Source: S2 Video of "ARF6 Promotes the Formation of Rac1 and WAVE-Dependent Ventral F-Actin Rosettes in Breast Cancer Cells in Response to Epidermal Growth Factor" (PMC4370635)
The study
The authors use MDA-MB-231 human breast adenocarcinoma cells to study how the small GTP-binding protein ARF6 affects the actin cytoskeleton. They mimic the high ARF6 activity reported in invasive breast tumours by stably expressing ARF6T157N, a fast-cycling mutant that exchanges GDP for GTP spontaneously.

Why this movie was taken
It is part of the basic live description of cells expressing ARF6T157N, here in a region close to the cell edge. The cells were transiently transfected with DsRed-cortactin (shown in grey; cortactin is an F-actin-binding protein) and plated on unlabelled cross-linked gelatin. Imaging is by TIRF microscopy, which shows only the fluorescence close to the ventral surface, where the cell faces the gelatin. ARF6 itself is not labelled. Single panel; one frame per minute, with the printed clock running from 0 to 27 min. Scale bar 10 µm. The white box marks a region of interest, probably the one enlarged in a figure of the paper.

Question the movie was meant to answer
How is cortactin distributed at the ventral surface near the cell edge, and does that distribution change over time?

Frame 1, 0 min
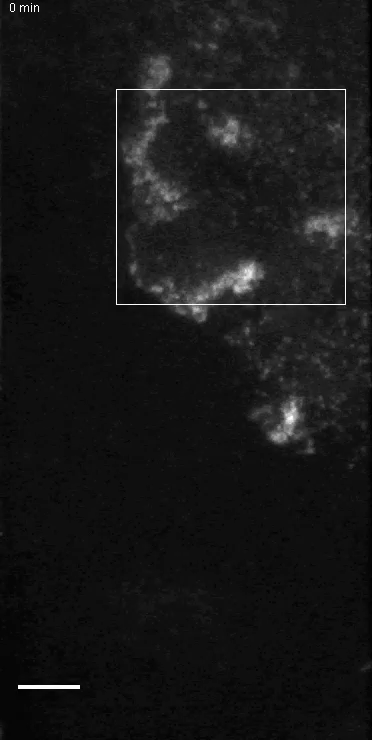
This breast cancer cell is gathering cortactin into a few large assemblies at its ventral surface, where it probably keeps dense branched actin against the gelatin. Cortactin binds F-actin and the Arp2/3 complex, and from other work it stabilises branch points in lamellipodia, on endocytic vesicles and in invadopodia, the protrusions with which MDA-MB-231 cells degrade matrix. ARF6 cycles between GDP and GTP at the plasma membrane and endosomes, steering membrane recycling, Rac activity and phosphoinositide production. The T157N mutant loads GTP spontaneously, so this cell should have chronically high ARF6 signalling, and the movie asks whether the resulting cortactin pattern is fixed or keeps remodelling.

At time zero, cortactin forms broken, curved bands along the cell margin, one continuing inward as an arm that ends in a bright clump. Separate patches several micrometres across lie farther in and at the neighbouring edge, while fine puncta, perhaps small actin or endocytic sites, dot the rest of the ventral surface. The assemblies are far larger than typical dot-like invadopodia, but one frame cannot tell advancing lamellipodia from ventral actin patches or waves. Brightness in TIRF also depends on how closely the membrane approaches the gelatin, and unlabelled gelatin cannot report degradation.

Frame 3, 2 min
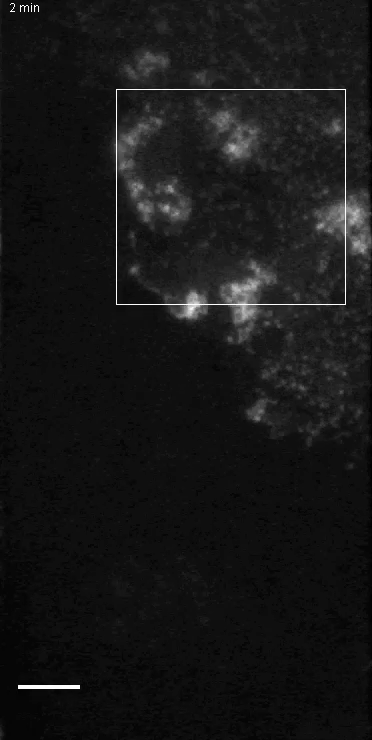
The cell is rebuilding its cortactin assemblies within a minute or two, so the pattern is not fixed. The arm separates from the marginal band by 1 min; its inner clump then spreads several micrometres toward the edge, while cortactin concentrates into a bright focus on the margin. The interior patch enlarges and shifts a few micrometres deeper, and the patch farthest inside broadens. At the neighbouring edge, the large patch loses most of its cortactin.

The margin itself moves little, so cell advance cannot explain these changes. Probably Arp2/3-driven branching adds actin on one flank while older network disassembles on another, with cortactin tracking the living network, rather than finished patches sliding. Fine puncta persist around the fading patch, which argues against wholesale membrane lifting from the gelatin, though not local lifting. Such rapid turnover favours dynamic ventral actin patches or waves over stable invadopodia, which in other work often last tens of minutes or longer. The role of ARF6 cannot be judged without a control cell.

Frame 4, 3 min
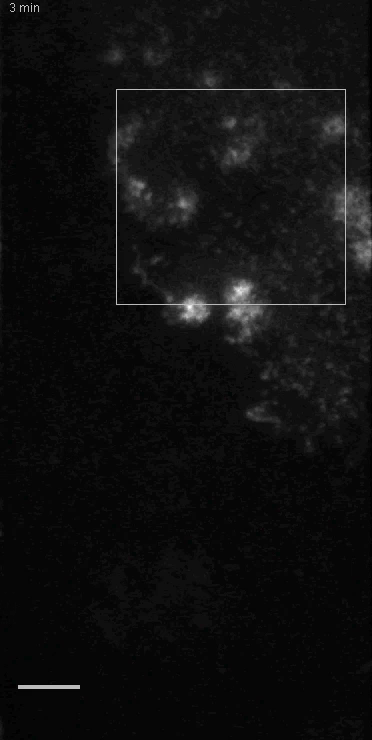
The cell turns over neighbouring cortactin assemblies independently, dismantling some while others persist or grow. The curved marginal band breaks into two weaker remnants, and the clump at its own inward-curled end contracts around one focus. The interior patch behind this band loses most of its cortactin within this minute. The bright marginal focus, by contrast, becomes broader and rounder, and the assembly beside it, which descends from the former arm, loses its inward extension and condenses into two lobes. A small patch deeper inside enlarges, while the large patch farthest inside retreats on its flank facing the band and separates into two masses.

The image is slightly dimmer and softer, so a small focus change may exaggerate the losses, but it cannot explain gains elsewhere. Local control of branched actin is more likely: Arp2/3 nucleation continues at some sites while debranching and cofilin-driven disassembly probably win at others. The margin beside the curved band creeps outward by only about 1 µm, so this remodelling is still barely coupled to visible advance.

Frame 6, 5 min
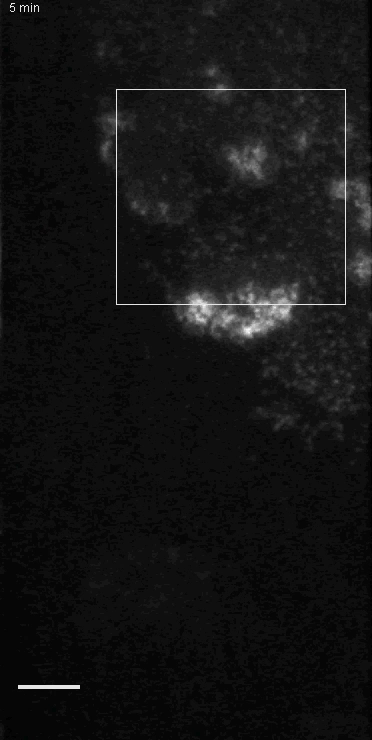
The cell is spreading branched actin sideways along its margin while losing ventral contact just beside it. The two-lobed cortactin assembly opens into a broad mesh by 4 min. By 5 min it has met the neighbouring marginal focus, forming a nearly continuous band about 20 µm long. The far end of the band advances roughly 5 µm in two minutes, while its former bright inner lobe fades and a dimmer zone opens behind the outer rim. This pattern suggests that Arp2/3 activity recruits fresh network at the flanks as older actin behind disassembles, as in the self-propagating actin waves of other cells.

Elsewhere, the clump at the inward end of the curved band almost vanishes by 4 min, the small interior patch grows, and the farthest large patch thins into an arc. These opposite fates argue against a shared focus change. Between the curved band's remnants and the mesh, ventral signal along the margin falls to the exterior level, setting the border of the contact zone back about 9 µm; the edge has either retracted there or lifted from the gelatin. The remnant farther from the mesh instead shifts 1-2 µm outward, through slight local protrusion or closer membrane contact.

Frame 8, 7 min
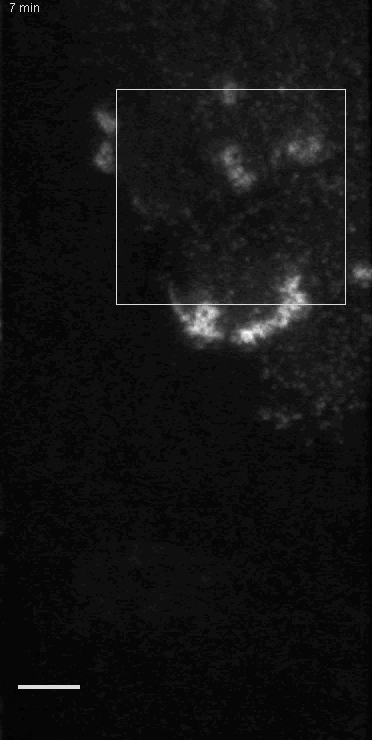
The cell is hollowing out its large cortactin assemblies, which become narrow fronts at their flanks. The marginal mesh clears from behind at 6 min, leaving a crescent, and by 7 min the crescent breaks into a compact lobe with a thin tail along the margin and a separate arc 2-3 µm wide. The interior patch repeats the sequence, opening into a cup and then an oblique bar. This shared behaviour strengthens the wave-like reading: Arp2/3 probably keeps branching actin at the leading flank while older network behind it is debranched and severed.

Close by, a faint site deep inside grows into a patch about 6 µm wide within two minutes, as the farthest arc almost disappears. Fresh local assembly is likely, though a contribution from actin or regulators released by fading patches cannot be excluded. The lobe and the upper remnant of the curved band sit 1-2 µm farther outward, consistent with slight protrusion, while the lower remnant thins to a faint rim and fades.

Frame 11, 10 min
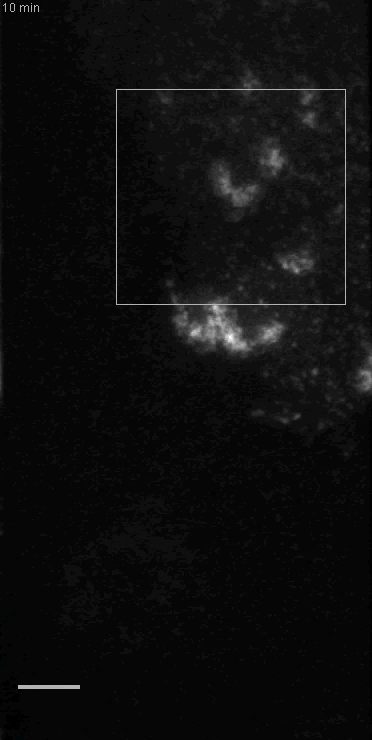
The cell is losing ventral contact from an outer strip while it relocates branched actin farther in, dismantling some sites and starting others. The marginal arc loses its inward arm by 9 min, while its outer part builds toward the neighbouring lobe; by 10 min the two share a mesh. Just beyond the vanished arm's inner end, a faint site at 8 min becomes a patch about 6 µm wide by 10 min. Surviving network or local regulators may seed it, though independent Arp2/3 activation is possible.

The deep patch that grew by 7 min splits: its main mass ends about 5 µm nearer the interior patch, while smaller fragments appear on the opposite side. Diverging fronts fit outward-propagating assembly better than sliding of one intact patch. The interior bar condenses, then reopens as a V.

The last remnant of the curved band disappears by 10 min, so its earlier outward shift did not establish a lasting cortactin-rich protrusion. The strip behind it goes dark too, and the border of ventral signal falls back 5-9 µm, so the edge has retracted or lifted there once its cortactin was gone. Slight dimming may exaggerate losses, but not one confined to this strip.

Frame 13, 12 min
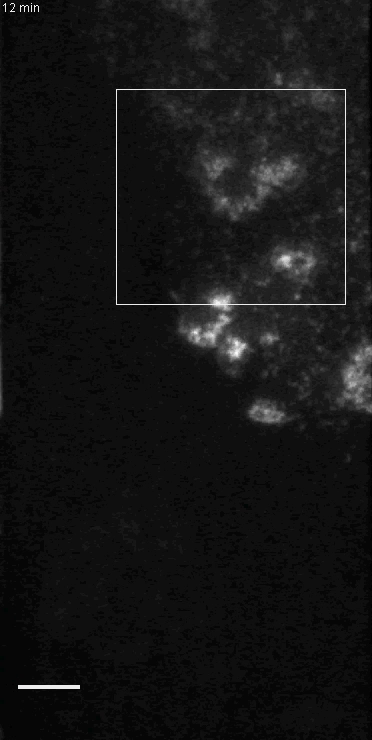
The cell is opening an interior cortactin patch into a ring while restarting assembly at the neighbouring edge. The patch that appeared near the vanished arm is mottled at 11 min, and by 12 min it surrounds a dim centre about 2 µm wide. This fits Arp2/3-driven branching spreading outward as older central actin disassembles, although central membrane lifting could also dim TIRF. The interior V and the deep mass join into a scalloped front about 17 µm across, so neighbouring fronts can merge.

The outer strip beside this front keeps losing ventral contact: by 11 min its border has fallen back another 4-6 µm, leaving near-exterior darkness almost up to the front.

At the neighbouring edge, which lost a large patch early on, a thin rim thickens within a minute into an oval about 7 µm long. It grows mostly inward, so new network can build without clear advance. The large patch farther along also expands. Meanwhile, the marginal mesh splits into separate foci, and its inner-flank remnant shrinks and fades. A slightly brighter image may exaggerate the gains, but not these losses. The cell therefore probably reactivates edge regions after clearing them.

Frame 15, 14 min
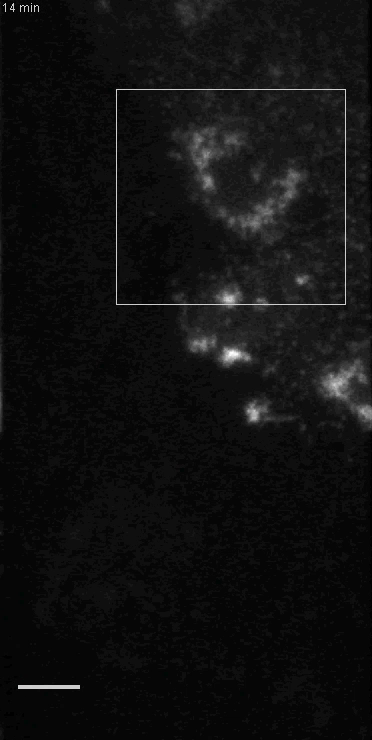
The cell is driving its merged interior front outward as an expanding arc, the clearest wave-like behaviour so far. The front widens from about 17 to 21 µm: the side facing the marginal foci advances about 3 µm and the arm nearest the open margin 2-4 µm, while the deep end hardly moves and the cleared centre roughly doubles in width. In other cells, ventral actin waves move at similar rates, averaging 1.6 µm/min in U2OS cells [PMC3206032]: activators recruit Arp2/3 ahead, while delayed inhibition and disassembly leave a temporarily refractory zone. That feedback is probable here, but unseen. The arm nearest the open margin now lies along the border of the darkened outer strip.

The nearby ring does not follow. By 13 min it disperses into faint fragments, and by 14 min one focus remains, so opening a centre does not guarantee a sustained front.

Along the margin, the mesh loses its bridge and leaves separate foci. The neighbouring oval condenses beside a thin edge strand, while the large patch farther along shifts 3-4 µm toward it and hollows behind. The edge beside these foci scarcely advances, so they remodel largely independently of protrusion.

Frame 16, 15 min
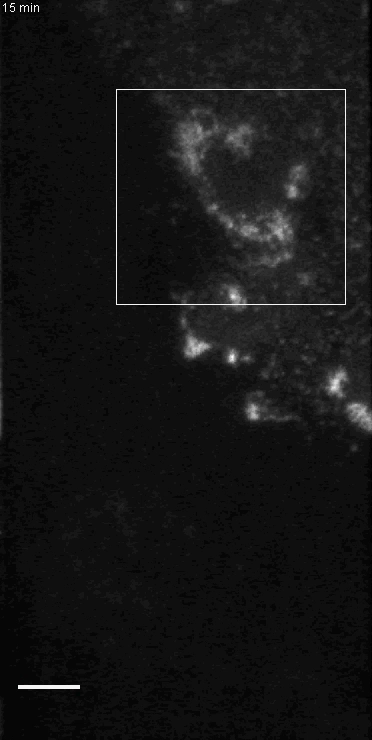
The cell is fragmenting its interior front while still pushing part of it outward. The side facing the marginal foci advances about 1-2 µm, and the arm nearest the open margin also shifts outward, but the deeper end breaks away as a separate patch and barely moves. Ahead of the advancing side, where there was only faint haze a minute earlier, cortactin forms a second, weaker band about 5 µm from the main one. Arp2/3 activity has probably spread or ignited there ahead of the established network. The arc therefore does not travel as one rigid unit: local assembly and disassembly seem to set the pace of each segment. Sharper focus may exaggerate the gaps, but not the new band.

Along the margin, one focus condenses into a wedge with a clearer strand along the edge, while its bright neighbour shrinks. The large patch farther along divides into two. The edge beside these foci hardly moves. Where the front borders the darkened outer strip, however, the limit of ventral signal shifts outward by about 1 µm in places, so assembly there may be starting to respread the membrane.

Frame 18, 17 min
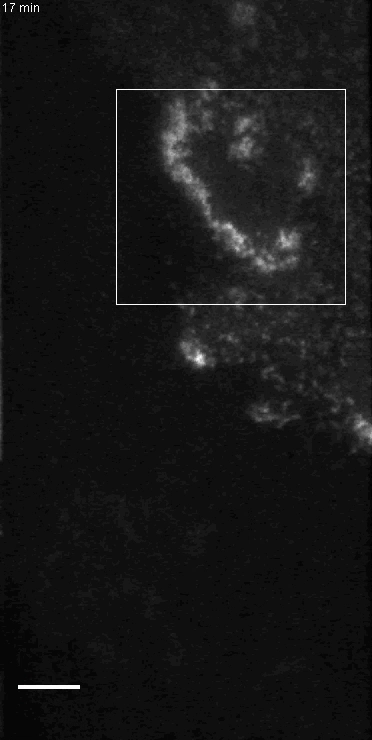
The cell reconsolidates its interior front into a continuous arc over 30 µm long and carries it forward by building ahead and clearing behind. By 16 min a cortactin mesh fills the gap between the established band and the weaker one ahead of it. By 17 min most of the older band has gone, leaving one residual focus behind a narrow front near the former weak band. Arp2/3 nucleation probably continued in the new network as older branches disassembled, so the breakup I stressed at 15 min was only partial.

The arm facing the open margin shifts about 3 µm outward and sharpens against the dark exterior. It may have reached the edge and be driving protrusion, but TIRF could also be reporting closer contact. The detached deep patch moves 1-2 µm the opposite way and weakens, consistent with outward spread that fails locally.

Along the margin, the wedge persists while its bright neighbour and the inner remnant fade. At the neighbouring edge, one patch vanishes by 16 min and another breaks up. Gains in the arc argue against a uniform focus loss.

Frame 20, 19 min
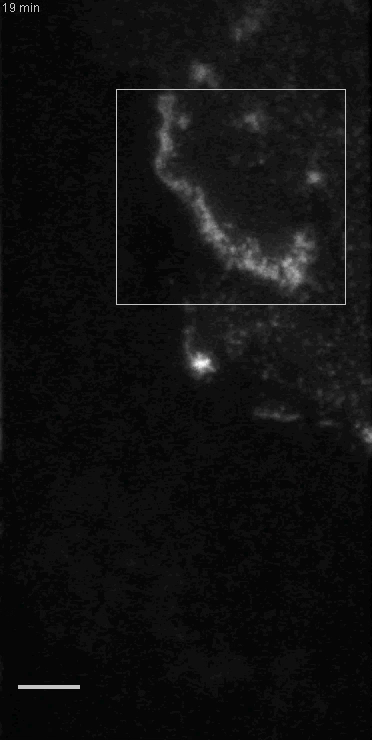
The cell keeps its interior front advancing on every outward side, even where it borders dark exterior. The end facing the marginal foci broadens by 18 min, then moves about 2-3 µm toward them by 19 min. The middle stretch moves out about 2 µm over the two minutes, and the arm beside it thins to about 2 µm while its outermost bend shifts 1-2 µm. The border of ventral signal moves out with the front, over a strip that had gone dark by 11 min. Arp2/3-driven assembly is therefore probably pushing membrane back across the gelatin, although TIRF cannot tell fresh protrusion from a lifted edge settling again.

Behind the front the cleared area widens: one inner patch is almost gone by 19 min and two others shrink to small foci, as expected if disassembly outpaces nucleation. The residual focus of 17 min is not simply left to decay; it persists and joins the front as a hooked end.

Along the margin, the wedge condenses to a bright spot with a thin edge strand, and the neighbouring patch flattens into a rim. The printed scale bar also dims at 19 min, so overall brightness loss is not biological evidence.

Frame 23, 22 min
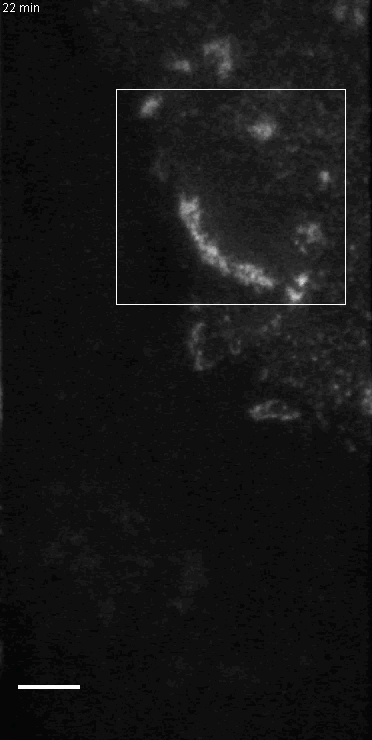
The cell is letting its long front die where it meets the open margin while a shorter segment persists. The margin-facing arm thins by 21 min and is nearly gone by 22 min, leaving a compact patch 2-3 µm farther outward. What remains is an arc about 20 µm long, roughly half the former length, advancing 1-2 µm. Overall brightness has recovered since 19 min, so these losses are real. A front that runs out of excitable cortex should collapse as disassembly overtakes Arp2/3 nucleation, but local membrane lifting is not excluded.

The hooked end did not stay joined: it detaches by 20 min, rounds up, then fades from its centre. The front tip also breaks off, consistent with locally controlled turnover.

Along the margin, the bright spot hollows into a thin outline about 7 µm long, and the neighbouring rim opens into a flattened ring, probably through assembly at the flanks and central disassembly. Deeper in the cell, behind the dying arm, a patch grows into a hook about 6 µm across, so the cell is still starting new sites.

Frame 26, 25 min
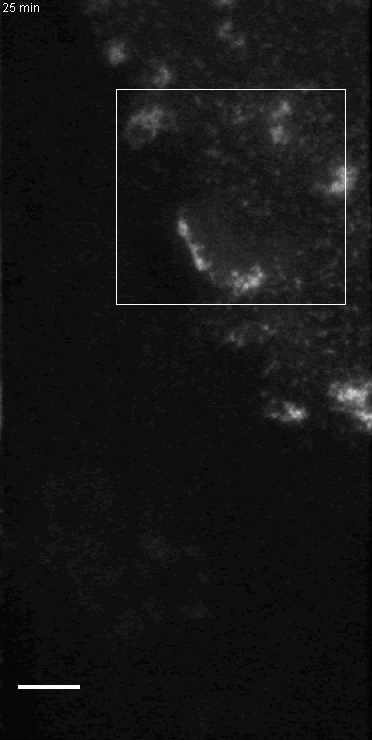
The cell is letting its long front run down, and losing ventral contact where it has gone, while starting new actin assembly elsewhere. The arc shortens from its margin-facing end and, by 25 min, splits into a thin strip about 8 µm long and a separate deeper patch. Where the arm has died, the border of ventral signal falls back 7-8 µm after 22 min, through retraction or lifting, as if branched actin had been holding the edge spread. At 23 min a weaker mesh lies just ahead of the arc, and the surviving parts shift 1-2 µm outward, so Arp2/3 probably still builds ahead even as disassembly wins overall. The broken-off front tip and fading former hook are almost gone by 23 min.

The compact patch I described as left by the dying arm is not just a remnant: it broadens to about 6 µm and hollows, spreading back toward the cleared margin. That cortex has perhaps regained excitability. A new patch also appears farther along this margin. The deep patch that broke from the front at 15 min, and has since travelled inward at about 0.7 µm/min, enlarges severalfold.

Along the margin, the thin outline disperses. The neighbouring ring fades at 23 min, then rebuilds as a compact patch while the large patch beside it expands. These simultaneous gains argue against focus loss.

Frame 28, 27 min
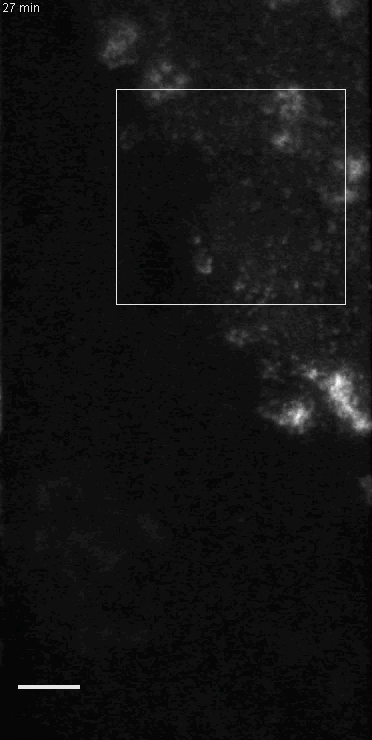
The cell finishes dismantling its long interior front while assembly carries on elsewhere. The strip bordering the open margin shrinks toward its inner end by 26 min and leaves a faint remnant 2-3 µm across by 27 min, as the deeper patch disperses into puncta. Disassembly has probably outpaced Arp2/3 nucleation here. The border of ventral signal falls back another 2-5 µm along the dying strip, so edge retraction or lifting accompanies the loss of cortactin.

The broad patch whose return I read as regained excitability thins to a faint ring at 26 min and is almost gone by 27 min, so any recovery was brief. Farther along that margin, two small foci meanwhile open into patches 6-7 µm wide with dim centres, and cortactin at the neighbouring edge builds into a bright band about 14 µm long beside a growing patch. These gains argue against focus loss.

Over 27 min, cortactin occupies spreading ventral patches, mostly remodelled within minutes. Where a front borders the open margin, ventral contact extends with it and is lost as it dies; elsewhere remodelling is largely independent of the edge. Whether ARF6 activity drives this, or the gelatin is degraded, this movie cannot show.

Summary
The cell gathers cortactin into micrometre-scale ventral assemblies, probably branched actin, that form, spread, hollow and vanish within minutes. At 0 min cortactin marks curved marginal bands and interior patches. By 5 min the curved band has broken up, the neighbouring-edge patch has nearly gone, and another marginal assembly has become a mesh about 20 µm long. From 7 to 12 min patches hollow into bars and rings, and two join into one front, traceable back to the interior patch of 5 min. This front forms an arc over 30 µm long by 17 min and largely disperses by 27 min, while new patches arise elsewhere.

Assembly ahead with clearance behind suggests self-propagating Arp2/3-driven fronts, as in actin waves of other cells. The edge is not passive. Ventral signal disappears from the outer strip in two steps, at 3-5 and 8-11 min, as its cortactin band dies, roughly halving the ventral contact visible there. From 14 min the interior front carries the border of contact outward again by 5-12 µm, and this gain is partly lost as the front dies after 22 min. Each loss could be retraction or lifting.

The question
Cortactin is concentrated in irregular patches, meshes, rings and arcs at the margin and several micrometres inside it, over a background of fine puncta. The distribution changes continually: the 0, 5, 14, 19 and 27 min frames share almost no large structure in the same form, and most remodel within a few minutes. The expanding front at 14-19 min shows the change best, and simultaneous gains and losses rule out focus drift as the whole cause.

The movie answers the descriptive question clearly for this one region. It does not show whether ARF6 activity is responsible, since it has no control cell, or whether the structures degrade the unlabelled gelatin. Companion movies of the study show similar cortactin patches opening into rings in another ARF6T157N cell, called ventral rosettes there, and ARF6T157N-GFP collecting around one cortactin cluster, which fits a local role without proving it.

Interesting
1. The neighbouring edge reignites: cortactin is bright at 0 min, faint at 5 min, returns as an oval by 12-14 min, thins to a rim by 19 min and is strong again at 27 min. This could mean an excitable hotspot with a recovery period. Confidence is moderate, with few cycles. Test with longer recordings and local photoactivation of Rac at varied intervals.

2. Ventral contact follows cortactin at the open margin: it is lost as the curved band dies, regained as the interior front arrives and lost again as that front collapses. Cortactin-rich actin may hold or push the edge across the gelatin. The association is clear; retraction versus lifting, and causality, are uncertain. Test with a membrane marker in TIRF plus interference reflection, and acute Arp2/3 inhibition with CK-666.

3. The interior front spreads in opposite directions. Toward the open margin it moves at about 0.7-1 µm/min, and its detached deep end travels inward at about 0.7 µm/min for over 10 min; toward the marginal foci, where a second band ignites ahead, it covers about 7-9 µm from 14 to 19 min. The outer arm advances against dark exterior for several minutes, stalls at 19-21 min, then collapses. In fibroblasts, circular dorsal ruffles also stall near cell edges and can decay at maximal extension [PMC4289068]. It may exhaust excitable cortex or a limiting component. Confidence in the motion is good, in the mechanism low. Test by FRAP, co-imaging Arp2/3 and PIP3 reporters, and micropatterned cells with different edge geometries.

